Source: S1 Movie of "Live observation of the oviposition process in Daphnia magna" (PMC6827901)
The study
The authors film living Daphnia magna (water fleas) as they lay eggs, both parthenogenetic eggs (which develop without sperm) and resting eggs (made in sexual reproduction), and use stained sections of fixed animals to examine the eggs during and after laying.

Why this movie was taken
It is the stereo-microscope view of an animal laying parthenogenetic eggs; a separate movie looks closer with a light microscope. Females were kept at low density (10-20 per 700 ml) so that they stayed parthenogenetic. An animal that had just moulted was moved to a petri dish with a little M4 medium and filmed. Eggs leave the ovary through an egg canal and are then carried in the brood chamber, the space surrounded by the carapace. No stain or fluorescent marker is described, so colours do not report any molecule. Single view; no labels, clock or scale bar seen in the first and last frames. Many frames are repeats (about 486 distinct of 2912). Frame interval is not given. Mature ovarian eggs are 240-350 µm across.

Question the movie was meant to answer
How does an egg move from the ovary to the outside during laying, and what happens to its shape?

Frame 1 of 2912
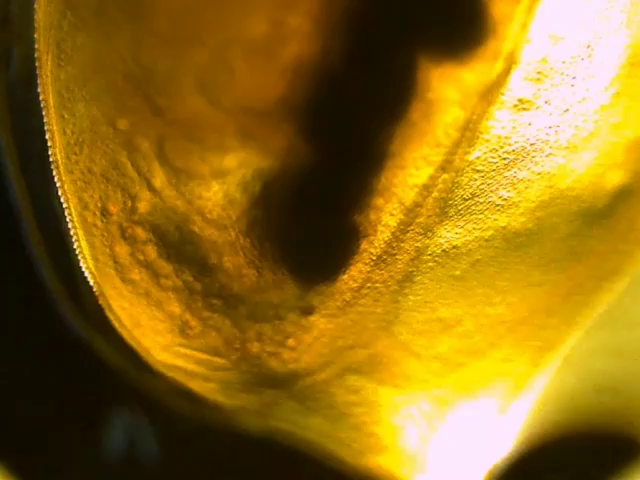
A freshly moulted *Daphnia magna* female is just beginning to transfer a clutch from her ovaries into her brood chamber. Her paired ovaries lie along the gut. In other work on *Daphnia*, each ovary stores large yolky oocytes and opens at its posterior end through a narrow egg canal into the dorsal brood chamber, where embryos develop under the carapace. Laying follows soon after the moult: in *Daphnia pulex* at 18 °C it starts about 13 minutes later (PMC4228505). Parthenogenetic eggs need no sperm, so passage through the canal is the key step. Mature eggs measure 240-350 µm across, and the movie asks how such a large cell gets out and whether it deforms to do so.

The animal still holds almost all her yolk. A thick, opaque, lobed mass in the trunk, ending in a blunt posterior tip, is probably a yolk-filled ovary blocking transmitted light, although the food-filled gut may contribute to the shadow. The only sign of laying is a tiny opaque speck just beyond that tip, probably the first egg cytoplasm to leave the canal and so a marker of its outlet. The canal itself cannot be resolved. The translucent carapace, with its fine surface sculpture and a margin bearing tiny spinules, encloses the body. The clear space between the trunk and the unspined, probably dorsal, side of the carapace is likely the brood chamber, and it is otherwise empty.

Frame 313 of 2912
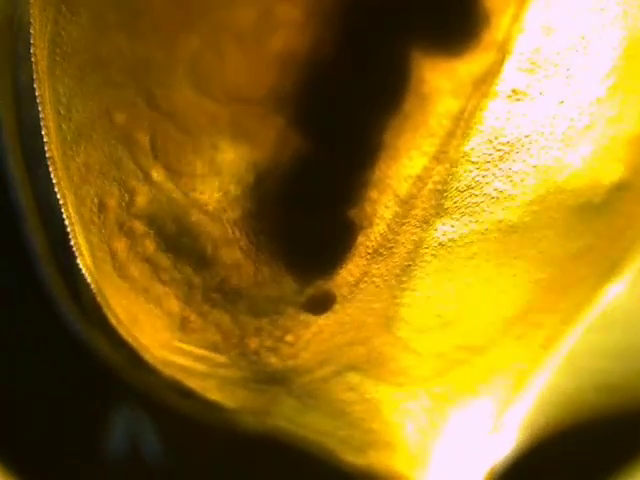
The first egg is being pushed out of the ovary through the egg canal, a little at a time. Just beyond the ovary's posterior tip, the barely visible speck swells steadily into a small, opaque, oval bead about a third as wide as the ovary. Its opacity resembles that of yolk, so it is probably the leading part of an egg whose remainder is still inside.

The bead keeps its place at its near end while growing, which marks the canal's outlet. It is far narrower than the ovary, and the link between them is too thin to resolve, so the egg must deform greatly, its soft contents flowing through and rounding up outside. Within the ovary, a faint line level with a notch in the dorsal outline begins to mark off the hindmost yolk mass, probably the oocyte that is leaving.

Ovarian pressure probably drives this, though no contraction is visible. The ovary's outline hardly changes, as expected when so little volume has left.

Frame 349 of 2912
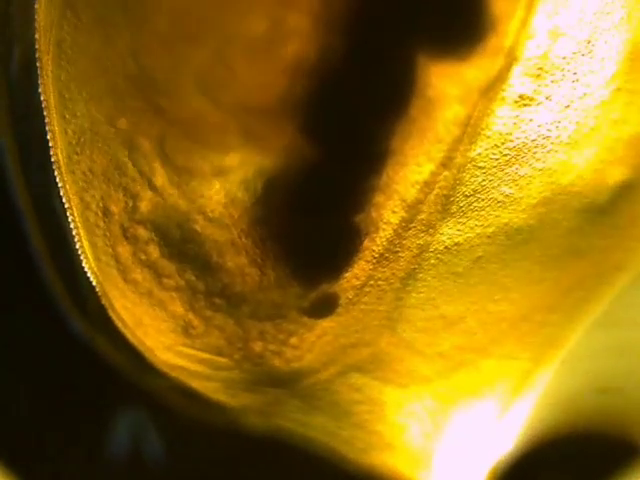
The egg keeps oozing through the canal, but slowly: over this short interval the oval bead outside lengthens by roughly a tenth and widens even less. Its long axis stays oblique to the ovary. Slow growth at a fixed outlet fits a narrow canal limiting the flow of yolky cytoplasm. The oval shape suggests that the extruded part is soft and bends to the space around it. The bead stays close against the ovary's tip, so it has probably not detached, and most of the egg should still be inside. The ovary shows no clear shortening or squeezing wave, so what drives the flow remains unseen.

Beside the ovary, a rounded, thin-edged structure repeatedly shifts and changes outline, probably a thoracic limb beating. If so, the female keeps water moving under her carapace while she lays, but the bead does not visibly pulse with this movement.

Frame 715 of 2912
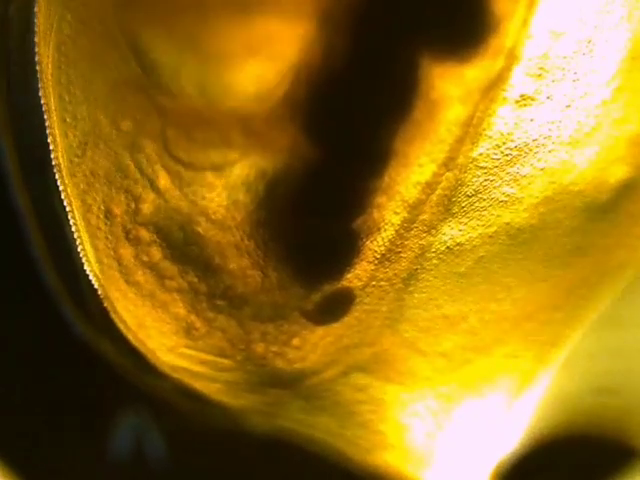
The egg continues to flow out through the canal, and the part outside is now growing in a clear direction. Its end nearest the brood chamber advances step by step, while the opposite end stays put beneath the ovary's tip and tapers to a short point. The extruded part has lengthened by nearly half and become a slanted teardrop. This suggests that the outlet lies at the tapered end, where the egg is still being fed from the canal, and that the free end expands into the space under the carapace. A soft egg surface, not yet held round by a stiff envelope, would allow this shape.

Growth is gradual, with no visible spurts, which favours sustained pressure over strong intermittent squeezes. The ovary still shows no definite shortening, so most of the egg probably remains inside. The limb-like structure beside it keeps shifting back and forth, while the egg grows in only one direction, so limb movement is unlikely to pace the extrusion.

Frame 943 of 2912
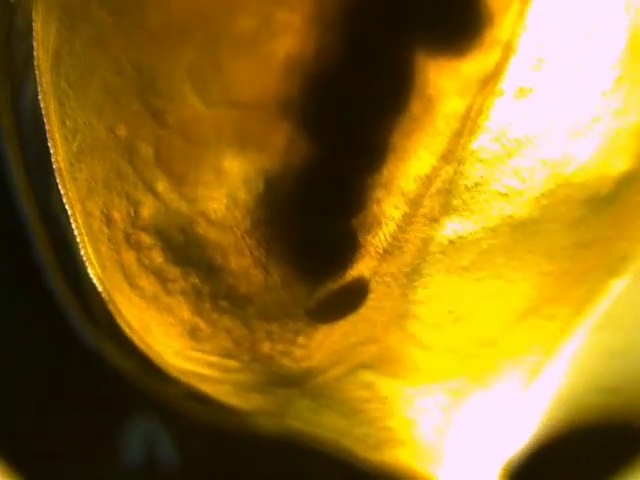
The egg keeps flowing out and extends further into the space under the carapace, lengthening by roughly a quarter while hardly widening. Its free end again does the advancing and its narrower end stays near the ovary's tip, so the slanted teardrop is becoming a smooth, elongated oval. Growth mainly in length suggests that the soft egg is being guided between the body wall and the surrounding tissue, rather than rounding up as a free drop would. A small shift of the animal late in the interval adds little to this change.

A thin clear strip now separates the egg's upper side from the ovary, so the two are not broadly joined. This fits feeding through a fine canal at the narrow end, although the link itself is still unresolved. The ovary keeps its outline, and the growth is slow and gradual, as expected if the canal resists a steady push. That push may come from the ovary wall or body-fluid pressure; neither is visible here.

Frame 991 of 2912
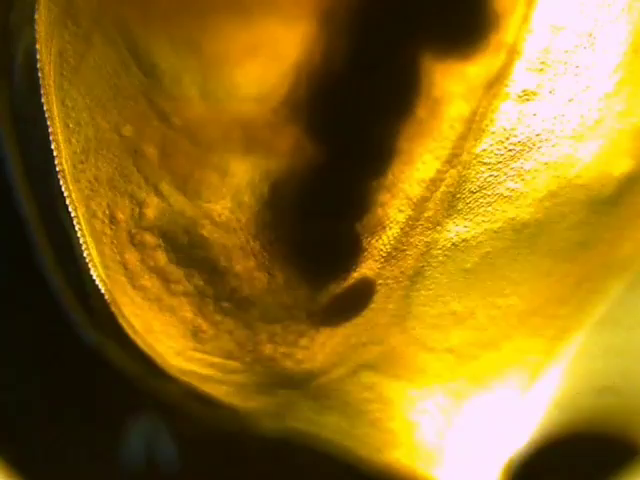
The egg does not measurably advance over this short interval. It stays a slanted oval just beyond the ovary's tip, and its small displacement at the end is shared by the ovary and carapace, so the animal shifted as a whole. Any extrusion in this time is too small to separate from that shift. This fits slow flow through a resistant canal, though a brief pause would look the same.

The egg keeps its elongated shape rather than rounding up, so it is probably still held at its narrow end and confined by neighbouring tissue. That end is less distinct now, but the carapace sculpture has sharpened at the same time, so a small change in focus is more likely than thinning or release of the egg.

The rounded, limb-like structure beside the ovary appears, shifts and fades again, and the tissue farther forward brightens late on. The female's trunk or limbs are therefore still moving, yet the egg does not respond, further evidence that these movements do not drive laying.

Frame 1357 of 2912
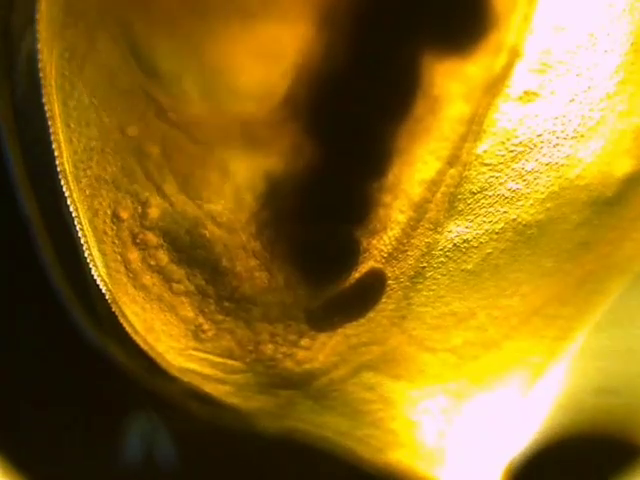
The egg is flowing out again and beginning to bend forward around the ovary's tip. The part outside lengthens by about a quarter and thickens by about as much, changing from a slanted oval to a slightly curved sausage. Its rounded free end advances in small increments along the ovary's probable dorsal side, toward the head. That is the way into the brood chamber, so the soft egg is probably following the free space there.

The end beneath the ovary's tip stays nearly in place but becomes blunter and darker. More yolky cytoplasm is probably filling it, although focus could contribute. This is where an egg fed at its rear end should thicken, even though the canal's junction with it stays out of view.

The ovary is not measurably shorter, and no squeezing wave crosses it. Growth is smooth, which still fits sustained pressure against a resistant canal, and makes the preceding standstill look more like slow flow than a lasting stop.

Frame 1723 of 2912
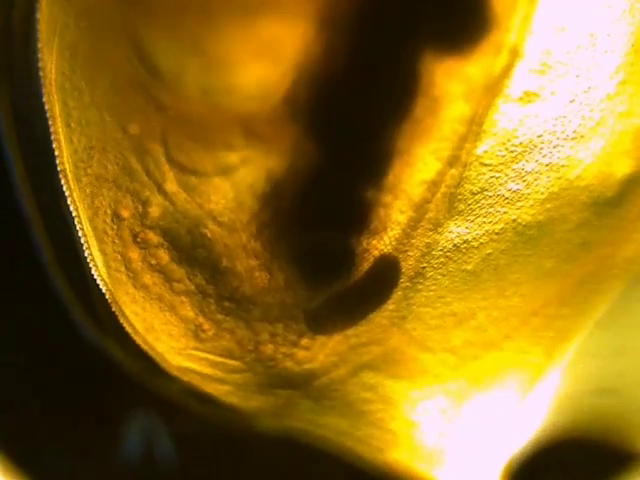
The egg keeps flowing out and turning forward around the ovary's tip. The part outside lengthens by about a fifth and thickens by a similar proportion. Its rounded front advances in small increments along the probable dorsal side toward the head, while the rear end stays beneath the ovary. With the rear fixed and the front advancing, new cytoplasm is probably still entering at or near that end, and the egg has not been released to slide away whole. Its smooth curve suggests that a soft surface is yielding to the surrounding tissue.

The ovary shows a first sign of emptying. Its dorsal edge just ahead of the tip draws in, and the faint line bounding the hindmost yolk mass creeps toward the tip while the tip stays put. That mass is therefore shortening, as expected if it is the oocyte now being laid. The change is small, and the ovary as a whole does not clearly shorten. No travelling constriction is visible, so gentle sustained pressure remains the likelier drive. The curved limb-like outline nearby shifts without any matching surge in the egg.

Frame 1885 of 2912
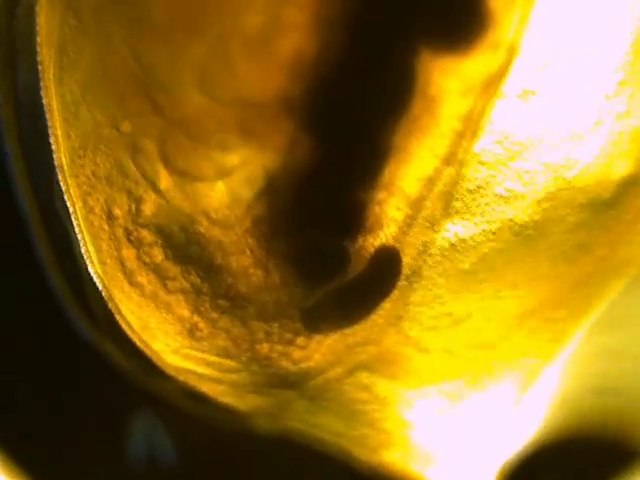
The egg keeps flowing out slowly, and its free end creeps a little farther toward the head along the probable dorsal side. The part outside lengthens and thickens by a little less than a tenth each while its rear end stays beneath the ovary's tip, so it is probably still being fed there. The egg's ovary-facing side becomes more concave, turning it into a bent sausage. A soft cell surface pressed around the ovary's tip would curve this way.

The hindmost oocyte is visibly giving up its volume. The compartment at the ovary's tip shortens by nearly a tenth and starts to let a little light through, while the yolk ahead of it stays opaque and moves up behind it. The clear strip between the tip and the egg also extends farther back toward the egg's rear end. The whole animal shifts slightly, but that cannot change the distance between the compartment's two ends. The ovary still shows no travelling squeeze, so slow, sustained pressure remains the likelier drive.

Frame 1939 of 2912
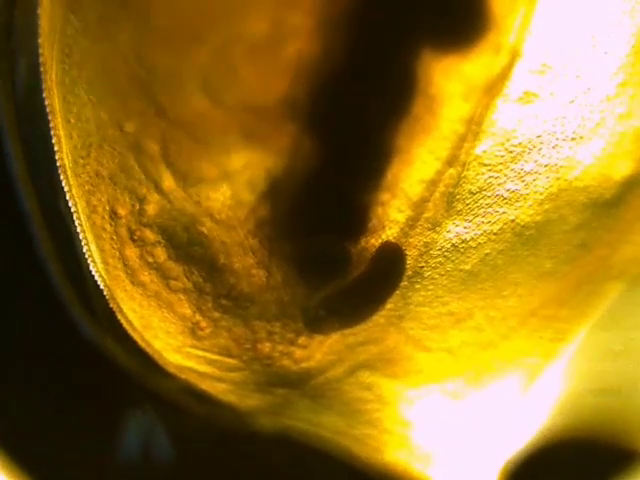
The egg barely advances over this short interval: its free end creeps a few percent of the egg's length toward the head, along the probable dorsal side. The ovary's tip shifts less than this, so part of the advance is probably real extrusion. The rear end of the egg stays beneath the ovary's tip, apart from a tiny displacement that movement of the animal or focus could explain. Near the end of the interval that rear end turns mottled, as the first pale granules or droplets appear just inside it. They probably come from a different region of the oocyte's contents now arriving through the canal, a direct hint that the egg is fed from its rear.

The egg keeps its bent-sausage shape, and its concave side still follows the ovary's tip. The soft cell therefore probably remains confined by surrounding tissue instead of rounding up. The hindmost oocyte inside the ovary shortens too little in so few frames to measure.

The thoracic limb, or tissue near it, shifts repeatedly, and the region farther forward brightens and darkens again. The egg creeps on without a matching surge, so sustained pressure remains the likelier drive.

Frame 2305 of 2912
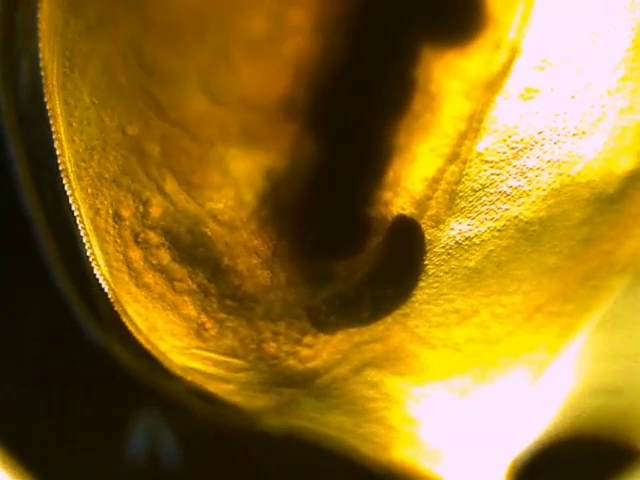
The hindmost oocyte is draining out of the ovary into the egg. The compartment at the ovary's tip shrinks to less than half its length and thins from opaque to translucent, but the ovary's end stays in place. What looks like a new blunt tip is the opaque rear face of the yolk ahead, probably the next oocyte, which moves toward the outlet as the last one empties. The ovary's contents therefore shift backward together, as sustained pressure on the whole ovary would make them do; no travelling constriction is visible.

Outside, the egg lengthens and thickens by roughly a fifth each, and its shadow enlarges faster per frame than before, so outflow has probably sped up. The rounded front advances along the probable dorsal side of the ovary, while the rear end remains beneath the tip. That rear end is pale and mottled, and its pale granules or droplets stream forward inside the egg, one batch after another. This flow shows that contents are still entering at the rear, so the egg has not been released. The mottled material is probably the last part of the oocyte, with less yolk than the part that left first.

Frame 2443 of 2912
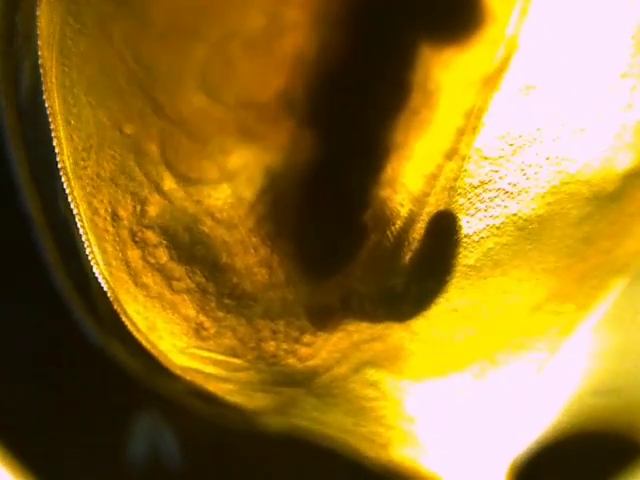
The first egg's tail is leaving the outlet, and a second egg has probably begun to emerge behind it. The hindmost oocyte's translucent remnant disappears from the ovary's tip, and opaque yolk from the next oocyte fills the tip within a few frames, although a small change in the animal's pose may add to that step. Soon afterward a dim, rounded bead appears beneath the tip, at the outlet where the first egg began. A small dark spot separates it from the first egg's pale, granular tail, and both spot and tail move steadily away from the outlet as the bead lengthens. The bead could be the last, pinched part of the first egg, but the newly filled tip makes a following egg likelier.

The first egg bends into a longer, slimmer J. Its free front swings toward the dorsal carapace, gradually at first and faster later, but gains almost no ground toward the head. Lengthening without thickening fits stretching and bending of soft cytoplasm after inflow has ended or nearly ended.

Finely striped tissue comes into view in the widening gap. It may be trunk muscle, and a shift of the trunk or abdomen may be pushing the egg outward, although no contraction is visible.

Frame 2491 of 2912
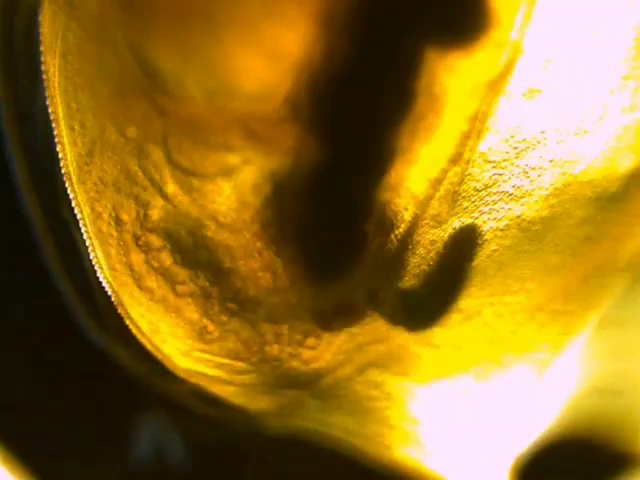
The first egg is moving deeper into the brood chamber and separating from the second egg that follows it out of the canal. Its dark, thick part shifts steadily toward the dorsal carapace, clearly farther than the ovary, which moves only slightly with the whole animal. Its tail thins and pales, and a notch deepens between it and the dim bead under the ovary's tip.

The bead lengthens by roughly a third, its front advancing from the outlet while its rear stays fixed, just as the first egg grew. This makes it very probably a second egg. A bead made of the first egg's own tail should thin as the egg pulls away, but this one enlarges. It is still dim, as the first egg was when small, because a thin layer of yolk blocks little light.

A pale strand with a dark spot still bridges the two, so the first egg is not yet free. It keeps its bent sausage shape, and its front becomes slimmer, so the soft cell is still deformed. The second egg pushing out behind it may help move it away, but trunk movement or water flow could also do so. The ovary's tip stays opaque and full.

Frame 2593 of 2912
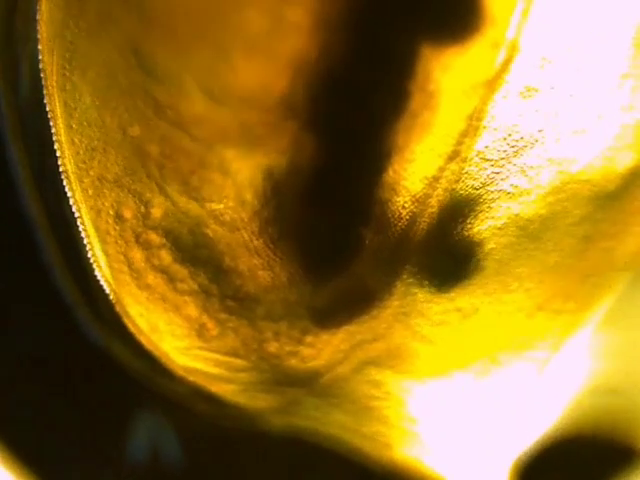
The first egg comes free in the brood chamber while the second egg keeps growing at the outlet. About a third of the way through this interval, the first egg's rear narrows to a pointed corner, the pale strand behind it parts, and a clear gap opens along its whole ovary-facing side. The whole cell then moves toward the head, rear end included, which an egg still held at the canal could not easily do. The dim contact that reappears later is probably overlap with trunk tissue.

Once free, the egg loses its J-shape, straightens into a spindle, then becomes shorter with a rounded, bulging rear. The soft cytoplasm may be relaxing or starting to bend, although rotation could foreshorten it and its blurring edges suggest a shift in depth. Water currents or trunk movement may carry it.

The second egg stays behind, anchored at the canal. It lengthens by roughly a third into a slanted oval and darkens as it fills, repeating the first egg's shapes at the same place. Its continued growth after the first egg has gone confirms that it is not a remnant of it. The ovary remains largely full, consistent with more eggs inside.

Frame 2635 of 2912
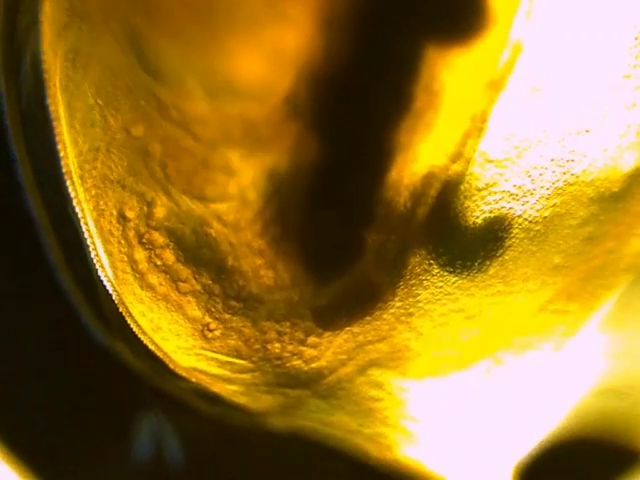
The first egg is folding within the brood chamber, so it is still soft and has not settled into a sphere. Its rounded rear bulges steadily outward, away from the trunk, by several times the animal's slight shift, while its headward arm stays beside the trunk. The notch between them deepens until the cell is bent like a hook, with its hollow facing away from the ovary, opposite to the curve it had while wrapping around the ovary's tip. Rotation could contribute to this outline.

Uneven pushing by trunk tissue, the carapace or water flow could bend a cell without a stiff envelope, but which one acts is not visible. Dim tissue overlaps the egg's trunk side, but the outlet is now occupied by another egg, so this is probably overlap and not a remaining connection.

At the outlet, the second egg creeps outward by roughly a tenth of its length, its rear still fixed beneath the ovary's tip. The ovary scarcely changes. Laying of one egg therefore continues while the previous one is still being carried away.

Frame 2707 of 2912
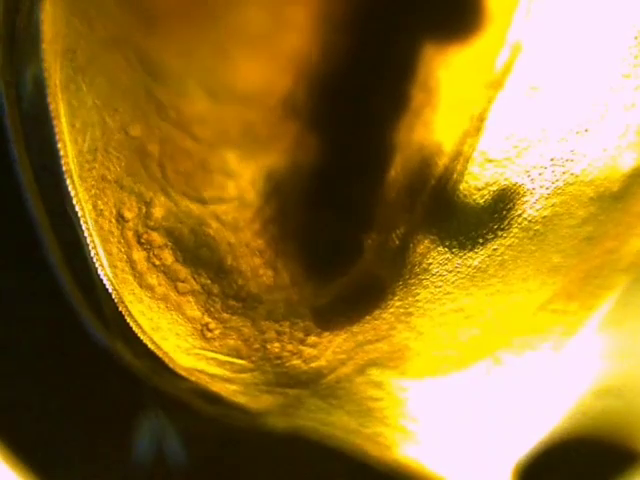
The first egg is still sliding toward the head within the brood chamber, and its hook is opening into a broader curve, so the cell remains soft. Its bulging side gradually moves headward while the ovary's tip stays in place, and its free outer lobe reaches farther toward the dorsal carapace. Meanwhile, the headward arm shifts toward the trunk, and more of it now shows as a dark shadow on the ovary side of the fine, striped trunk edge. The arm is probably slipping along the flank of the trunk at a different depth, seen through translucent tissue rather than re-entering the body.

Because the two ends move apart, the egg is probably being reshaped as it wedges between trunk and carapace, although rotation could also change its outline. The driving force, perhaps trunk movement or water flow, is not visible.

The second egg continues to emerge. Its free end advances by roughly another tenth of its length along the ovary's dorsal side, and it becomes wider and more opaque as yolk fills it. Its rear stays at the outlet. The ovary keeps its outline, as it did while the first egg was this small.

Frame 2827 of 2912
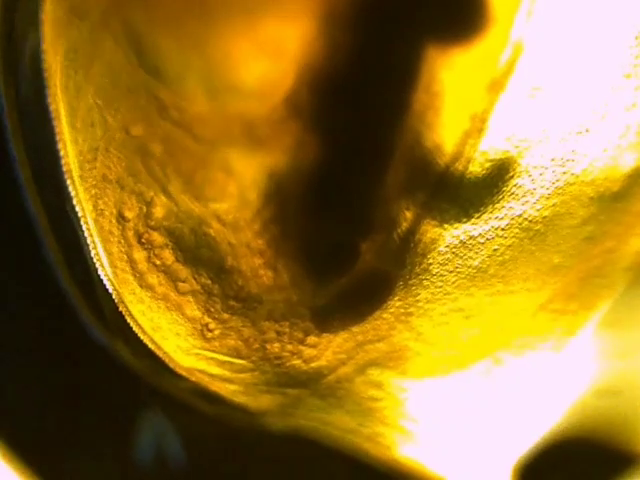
The first egg keeps moving toward the head through the brood chamber and stays soft enough to change shape on the way. Its rear margin advances steadily, by roughly half the egg's visible thickness, while the ovary's tip stays nearly in place, so this is real transport of the egg. Striped tissue that the egg had partly shaded beside the ovary's tip is now better exposed.

The egg's outer lobe slims and swings headward, and the hook flattens further into a shallow curve. Its inner arm gains little ground but darkens beside the trunk, so the egg may be gathering there as its rear catches up, although rotation could look similar. The egg has not rounded up. Water flow or trunk movement probably carries it, but neither force is visible.

The second egg grows into a thick, slanted oval at the outlet. It lengthens by less than a tenth but becomes clearly wider and darker, so inflow continues and goes largely into thickness. A clear strip again separates it from the ovary's tip, as it did the first egg. The ovary keeps its outline.

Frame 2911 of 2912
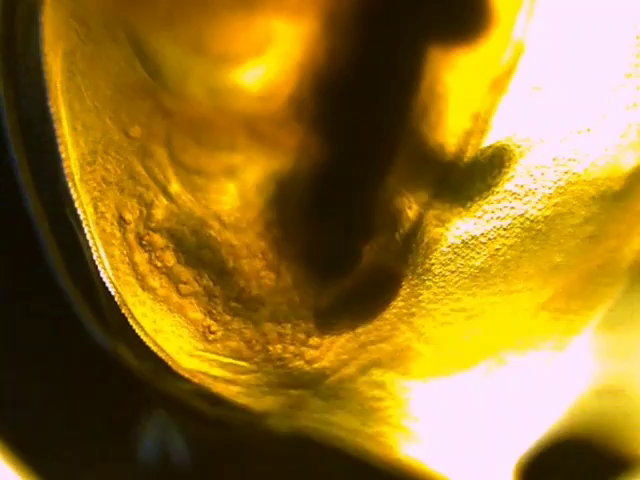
The first egg keeps sliding slowly toward the head through the brood chamber and is still not a sphere when the movie ends. Its rear margin advances a little more, exposing more striped trunk tissue, while the outer lobe becomes blunter and curls headward against the carapace. The inner arm stays as a dim shadow beside the trunk. This change exceeds the animal's slight shift, so the egg is probably still bending as it squeezes between trunk and carapace, although rotation could contribute. Brightening farther forward in the body comes and goes without a matching step in the egg, so the transporting force remains unseen.

The second egg is still being laid. Its free end advances a little farther along the ovary's dorsal side, and its rear stays at the outlet. It is now as long as the first egg was at about frame 1357 and looks thicker, yet it took only some 500 frames, so if frames are evenly spaced it is coming out more than twice as fast.

Overall, the movie supports slow extrusion of highly deformable eggs, one after another, through one narrow outlet, with release and headward transport of the first. Rounding must come later, if it occurs.

